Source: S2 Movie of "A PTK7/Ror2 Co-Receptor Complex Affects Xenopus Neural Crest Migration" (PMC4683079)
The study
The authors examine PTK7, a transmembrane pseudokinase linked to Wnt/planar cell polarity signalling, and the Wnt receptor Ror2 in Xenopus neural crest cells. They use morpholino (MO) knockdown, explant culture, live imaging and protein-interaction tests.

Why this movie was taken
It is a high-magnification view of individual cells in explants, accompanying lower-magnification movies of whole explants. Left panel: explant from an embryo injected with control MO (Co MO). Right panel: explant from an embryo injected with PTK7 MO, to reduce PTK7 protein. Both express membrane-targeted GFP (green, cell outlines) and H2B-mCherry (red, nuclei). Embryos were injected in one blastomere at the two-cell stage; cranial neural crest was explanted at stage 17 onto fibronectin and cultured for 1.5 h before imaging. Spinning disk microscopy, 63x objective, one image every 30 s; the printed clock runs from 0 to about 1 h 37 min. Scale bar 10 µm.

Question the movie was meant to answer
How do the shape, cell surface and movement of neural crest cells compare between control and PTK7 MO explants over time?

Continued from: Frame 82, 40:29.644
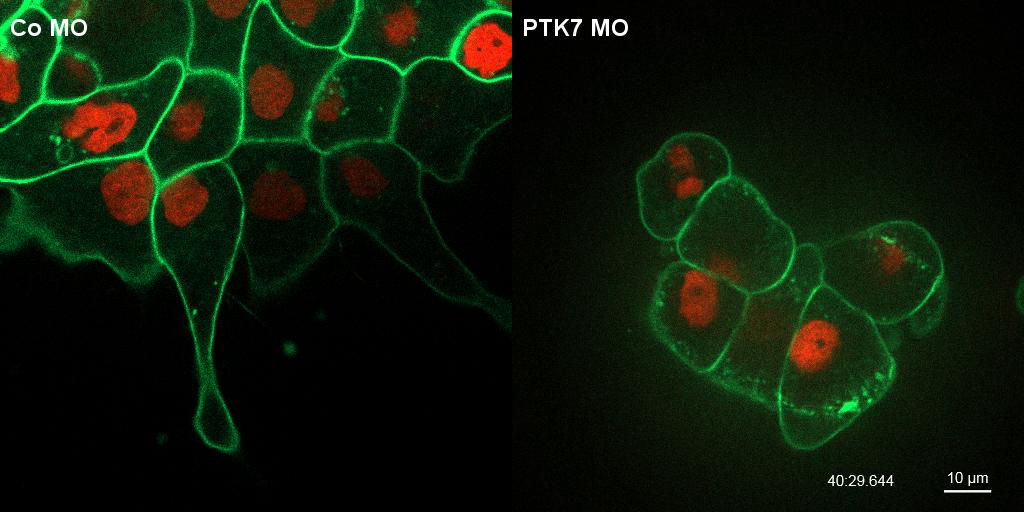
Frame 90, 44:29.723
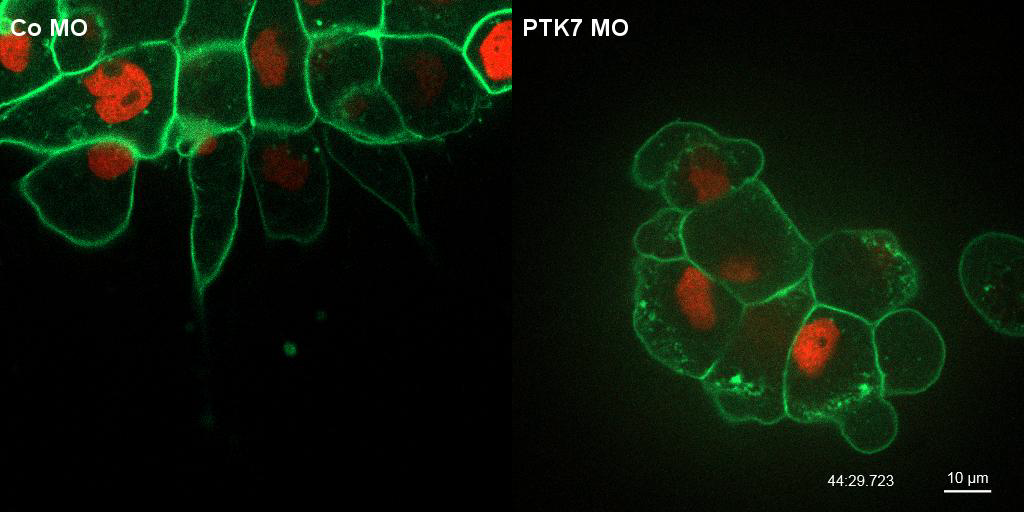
The control front cells are being drawn back toward the sheet while their long foot stays anchored. Its tip lies within about 6 µm of its earlier position, yet the cell behind narrows to a thread by 43 min, refills the foot by 44 min, then thins again. Front nuclei move about 6 µm rearward past the fixed remnant by 44 min, so contraction probably outpaces anchor release. Farther along, the tapered foot loses its distal half by 43 min and ends in a smooth point. In the last 30 s the front cells appear as separate lobes. Their lateral contacts may be unzipping, but the ring-like outline has returned and contacts have thickened, so a higher optical plane missing the thin brims could explain much of this.

The PTK7-depleted cells keep blebbing at changing sites, their clearest nuclei within about 2 µm. A narrow-necked bleb stands alone at 42.5 min and is gone 30 s later; by 44.5 min two clear blebs bud from one cell while puncta stay behind, so pressure can break out at several sites at once.

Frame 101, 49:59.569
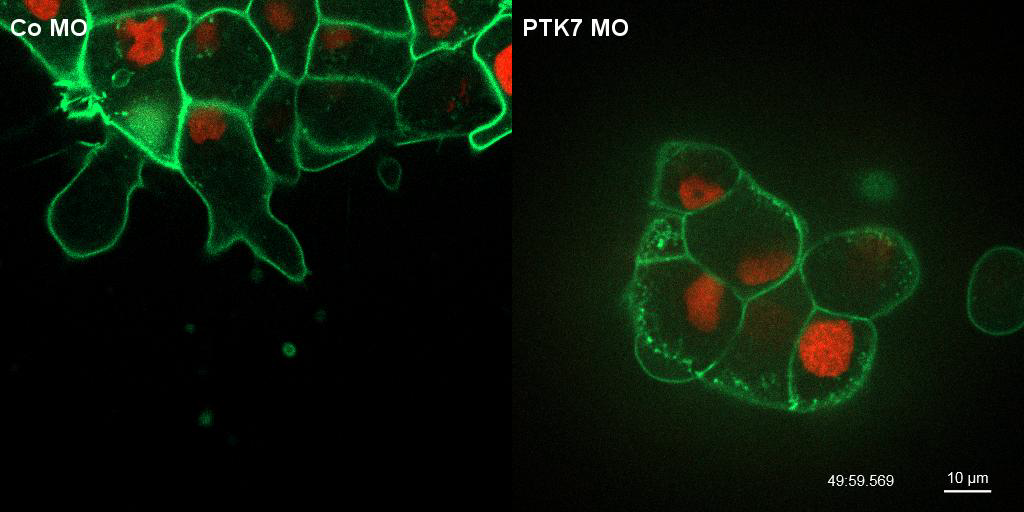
The control sheet briefly re-spreads, then pulls back over feet that partly hold. The long foot tears from its old tip: its main part recoils about 20 µm by 45 min, and a small membrane remnant is left fixed at the tip site, so contraction beat release of that adhesion. By 47 min the front lobes again meet along a contact, although a deep notch remains, so the apparent unzipping was largely transient. Nuclei behind the front then retreat about 9–12 µm past stationary remnants, leaving straight retraction threads. One front cell's lobe looks severed at 48–49 min, but a neck reappears by 50 min, so its body probably lies out of plane against the hazy, domed neighbour, whose crumpled, spiked edge suggests rapid recoil. The torn foot broadens by 48 min and redirects sideways as a new tapered foot. Farther along, the other foot thins to an isolated ring. One cell there condenses its H2B signal into threads from about 46 min, entering mitosis.

The PTK7-depleted cells still bleb in place, most nuclei shifting about 3 µm or less, one about 5 µm. By 50 min most margins are smooth, but one clear crescent stands beyond a row of puncta, probably marking the cortex the membrane left. The outlying cell keeps changing shape without joining the cluster.

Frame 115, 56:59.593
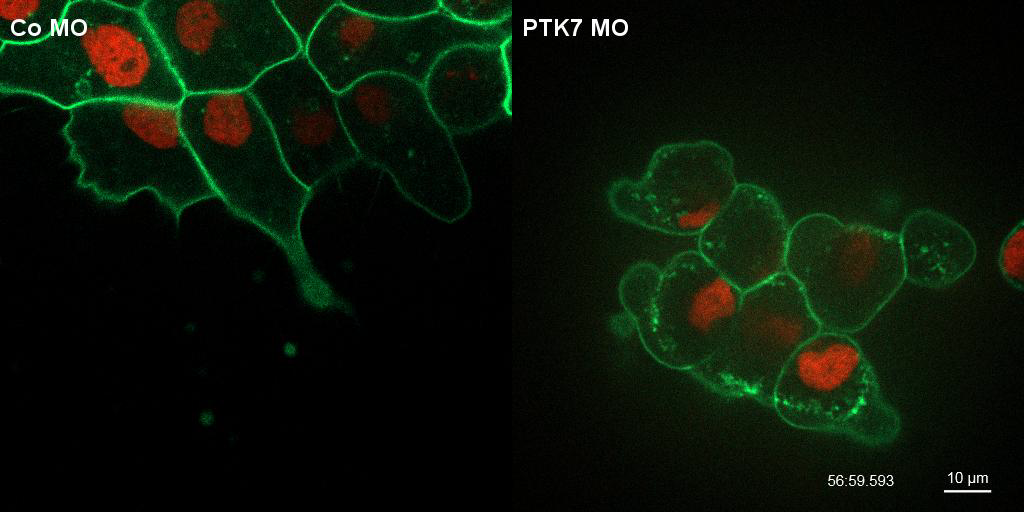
The control front cells have recovered from recoil by re-spreading. The lobe that looked severed regains a nucleus from 51 min, emerging beside the hazy domed neighbour, which confirms its body had been out of plane. From that lobe the cell spreads a broad brim while the crumpled membrane beside it vanishes. By 57 min the brim pulls in to a scalloped, spiky edge, as if contraction drew it between small remaining adhesions. Its neighbour's tapered foot advances about 10 µm, mostly by 52.5 min. The tip then alternates between rounded bulb and flared foot, suggesting repeated testing of adhesion. The ring-like piece farther along disappears, and a smooth lobe extends nearby. The cell with condensed chromosomes rounds up by 53 min, and a cell behind it with clumped H2B rounds too, with a comb of fine threads between them. Dividing cells thus let go of their spread shape while the sheet around them keeps moving.

The PTK7-depleted cluster loosens into rounder cells joined by shorter contacts and separated by deep notches, yet clear nuclei shift only about 2–5 µm. Blebs still turn over. At one corner a clear bleb disappears and, by 56–57 min, a puncta-filled bulge takes its place, either cytoplasm following the membrane outward or another cell entering the plane.

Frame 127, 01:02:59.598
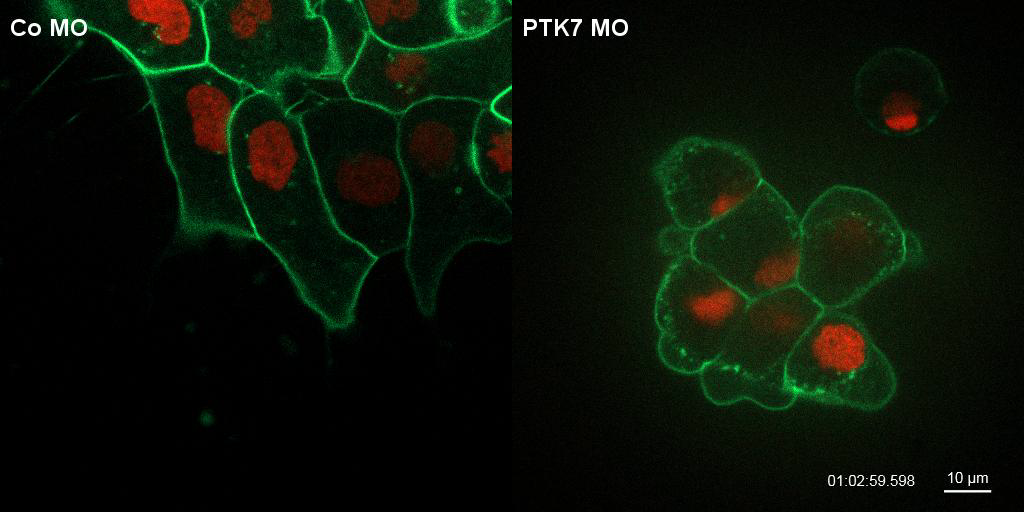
The control front cells move into their own protrusions. The long foot flares, then fills and widens as its cell body enters, with the tip ending only about 5 µm farther on. Front nuclei travel about 12–16 µm past a fixed remnant, as if the anchor now carries traction. On the trailing side, membrane crumples at 58 min, then the edge pulls in, leaving straight retraction fibres and a smooth, taut margin. Two nuclei behind the front move along the margin but slightly rearward, and by 62–63 min ragged strands cross a gap at that contact, probably as opposing pulls strain it. The rounded mitotic cell shows radiating chromosome arms, but no separation.

The PTK7-depleted cluster blebs without advancing, most nuclei shifting 5 µm or less. A puncta-filled side body repeatedly vanishes and returns within a minute or two. Its straight border is about 1.5 times brighter than free edges, like the cell contacts, and it forms its own bleb, so it is probably a separate cell swinging through the plane. A detached round cell turns steadily: its bright H2B cap sweeps about three-quarters around in five minutes as the cell drifts about 15 µm. Membrane-GFP spots turn at nearly the same rate, so the whole cell seems to rotate, not just its nucleus. Weak attachment would permit this.

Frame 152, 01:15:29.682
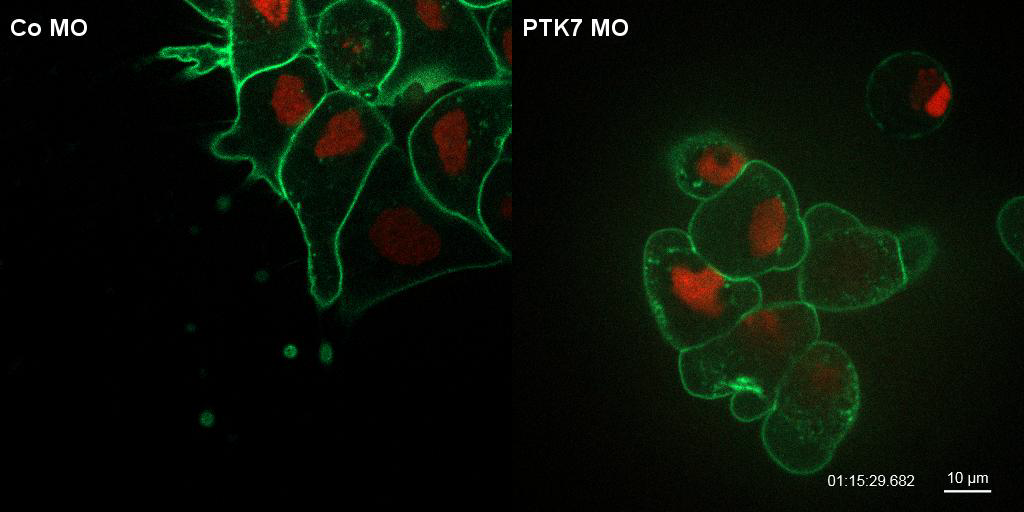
The control sheet has handed its advance to another cell. The front pair spreads broadly until about 67–69 min, then pulls back: their nuclei move roughly 15–20 µm, mainly along the margin, past fixed remnants, leaving spikes, fibres and crumpled membrane. Their neighbour's nucleus advances about 14 µm toward free space behind a thin new lamella. The long foot narrows to a bulb-tipped stalk at 69 min, and a new remnant then marks that spot, so contraction probably tore the cell from its anchored tip. The foot re-extends by 73.5 min. Just behind, another cell rounds up with condensed chromosomes and then a bar resembling a metaphase plate; no separation is visible.

The PTK7-depleted cluster loosens as upper nuclei shift about 9 µm away from the lowest cells, while blebbing persists. The side body keeps a straight border nearly twice as bright as free edges, as expected where two cell membranes meet, and it throws its own blebs, so it is most likely a separate cell whose nucleus lies out of plane. The detached cell turns about four-fifths of a revolution in 12.5 min, half its earlier rate and without visible blebs. Membrane spots still turn with the chromatin cap, so this is slow rolling of the whole cell, and bleb-driven circus movement is not supported.

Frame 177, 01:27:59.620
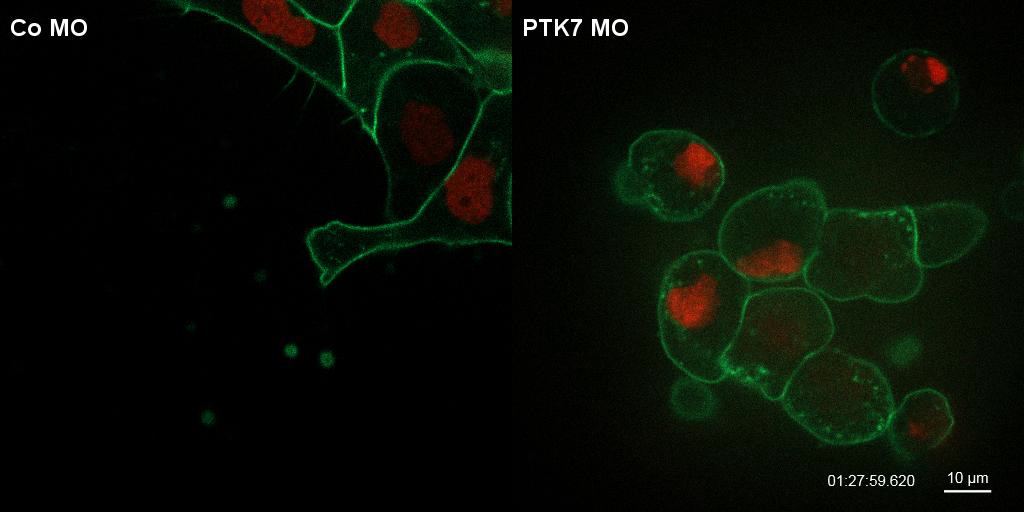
The control sheet has passed its lead to yet another cell. By 79.5 min the long foot is fully withdrawn, leaving a short, spiky edge, and its neighbour's lamella collapses; that neighbour's nucleus retreats about 24 µm past fixed remnants. From 82 min the cell behind, newly exposed to free space, pushes out a foot that advances roughly 25–30 µm, fastest at first, and ends in a flared, two-pronged tip. Its nucleus lags after 84 min, so protrusion currently outruns body traction. The margin behind becomes a taut arc with short retraction fibres. The mitotic cell leaves view before any division is seen.

The PTK7-depleted cells keep blebbing without spreading; most nuclei shift about 5 µm or less. The uppermost cell parts from the cluster from about 83.5 min, with clear, bleb-like lobes sometimes bridging the gap, so cohesion is weakening locally. The side body repeatedly vanishes and returns, once as a clear lobe beyond the same bright, straight border; a blebbing neighbour cell moving through the plane explains this best. The detached cell's chromatin cap makes about four-fifths of a turn, nearly pausing from 83.5 to 87 min and then resuming, without visible blebs.

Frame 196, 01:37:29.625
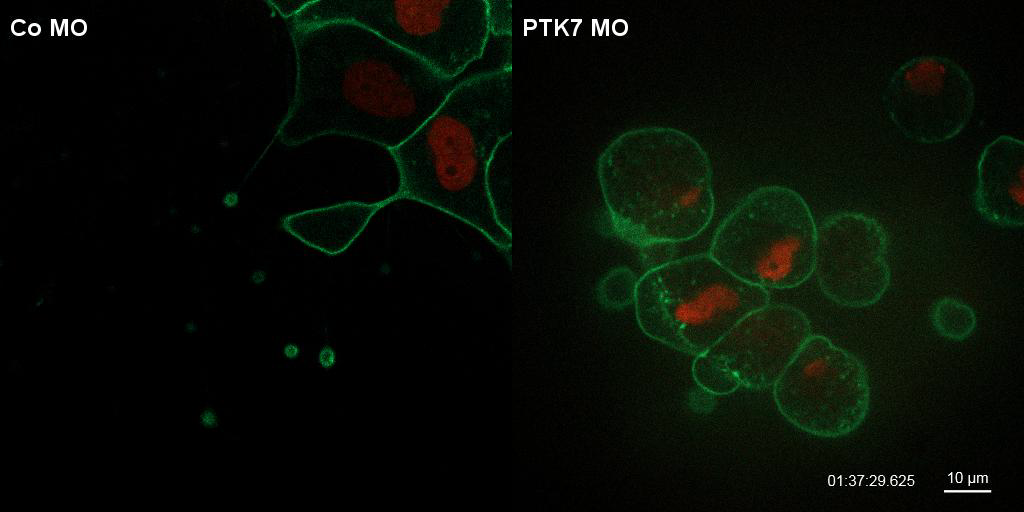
The control front cells are pulling back against anchors that still hold. The newest foot keeps its place, its tip shifting only about 5 µm, while its nucleus retreats roughly 8 µm past fixed remnants; the broad neck thins to a thread and the foot becomes a smooth teardrop, so contraction again outpaces adhesion release. The cell beside it moves about 14 µm along the margin and rearward. By 93 min it reaches toward open ground with a faint pointed edge, which later draws in, and a taut thread spans to an old remnant.

The PTK7-depleted cells end as they began, blebbing without lamellae. Most clear nuclei shift within about 4 µm, the uppermost cell's about 7 µm. That cell touches the cluster only now and then, often through clear lobes that come and go, so its cohesion stays weak rather than lost. The side body is in view with puncta at 91–92 min, behind its straight bright border, and gone by 94.5, as for a neighbouring cell leaving the plane. The detached cell's chromatin cap makes almost another turn, without visible blebs. PTK7 depletion thus accompanies lost spreading and traction; this movie cannot separate weak adhesion from altered contractility.

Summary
Control neural crest cells move by coupling protrusion, anchorage on fibronectin and contraction, while lateral contacts keep them together. They began as broad, flat cells with spikes confined to free edges. By 0:32 the front had recoiled 20–35 µm, leaving membrane remnants. It re-spread from about 9 min, then alternated feet, taut concave arcs and retraction, with nuclei often jumping 4–6 µm within 30 s. When feet held, bodies sometimes followed (33–34 min, 57–63 min); when contraction won, cells recoiled and tips tore off (45–50 min, 67–75 min). The lead passed between cells. Some control cells rounded with condensed chromosomes from about 46 min; no separation was seen. By 97 min the sheet had shifted along its margin and rearward past fixed remnants, so this view does not show steady outward advance; in the companion low-magnification movie, control cover nearly triples in three hours.

PTK7-depleted cells stayed rounded and blebbed throughout, often for 30 s to 2 min, without flat lamellae. Their nuclei mostly shifted a few µm between views, up to about 10 µm at 63–75 min as the cluster came apart. The cluster loosened progressively after about 50 min into rounder cells with short contacts.

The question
The movie answers the descriptive question clearly for these two explants: control cells are flat, with spiky or lamellar edges, and translocate, whereas PTK7-depleted cells are round, bleb and barely travel. Frames at 0:00, 20:30, 34:00 and 50:00 show the contrast, and 97:30 shows that it persists. Companion movies agree: depleted explants shed round cells, and added Ror2 restores spreading, which supports specificity.

It answers the mechanism only partly. Membrane extends in both conditions, but in depleted cells it does not become visible traction. Adhesion, myosin and polarity were not measured. Other work reports less active RhoA and more active Rac1 after Ptk7 loss, and rescue of migration by active RhoA (PMC12083869), so a simple excess of Rho-driven contraction is less likely. Neural crest lacking cadherin-11 or syndecan-4 blebs and adheres poorly (PMC4786774), so weak adhesion is plausible here. Control cells also retracted repeatedly and once apparently blebbed (21 min).

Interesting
1. Control cells leave round or ring-like membrane remnants, one exactly where a foot tip tore off near 45 min, and they stay fixed to the end. They could be torn adhesions or migrasome-like structures. I am confident that they persist, but unsure of their identity. Integrin and tetraspanin labelling with electron microscopy would test this.

2. In PTK7-depleted cells, membrane-GFP puncta often line the base of clear blebs (50:00), and one corner reblebs about once a minute (10–12.5 min). The cortex may hold vesicles back, with locally weak membrane attachment. I am moderately sure of cortical exclusion, less so of weak sites. Imaging F-actin, phospho-ezrin and endosomes, then inhibiting myosin or strengthening membrane–cortex linkage, would test it.

3. A detached round cell beside the depleted cluster turns about three times one way between 58 and 97 min, fast at first and nearly pausing near 85 min. Membrane spots turn with its H2B cap, so the whole cell probably rolls, not the nucleus alone. Cause, and link to PTK7, are uncertain; flow or weak attachment could explain it. Surface beads, three-dimensional imaging and controlled flow on single control and rescued cells would separate these.

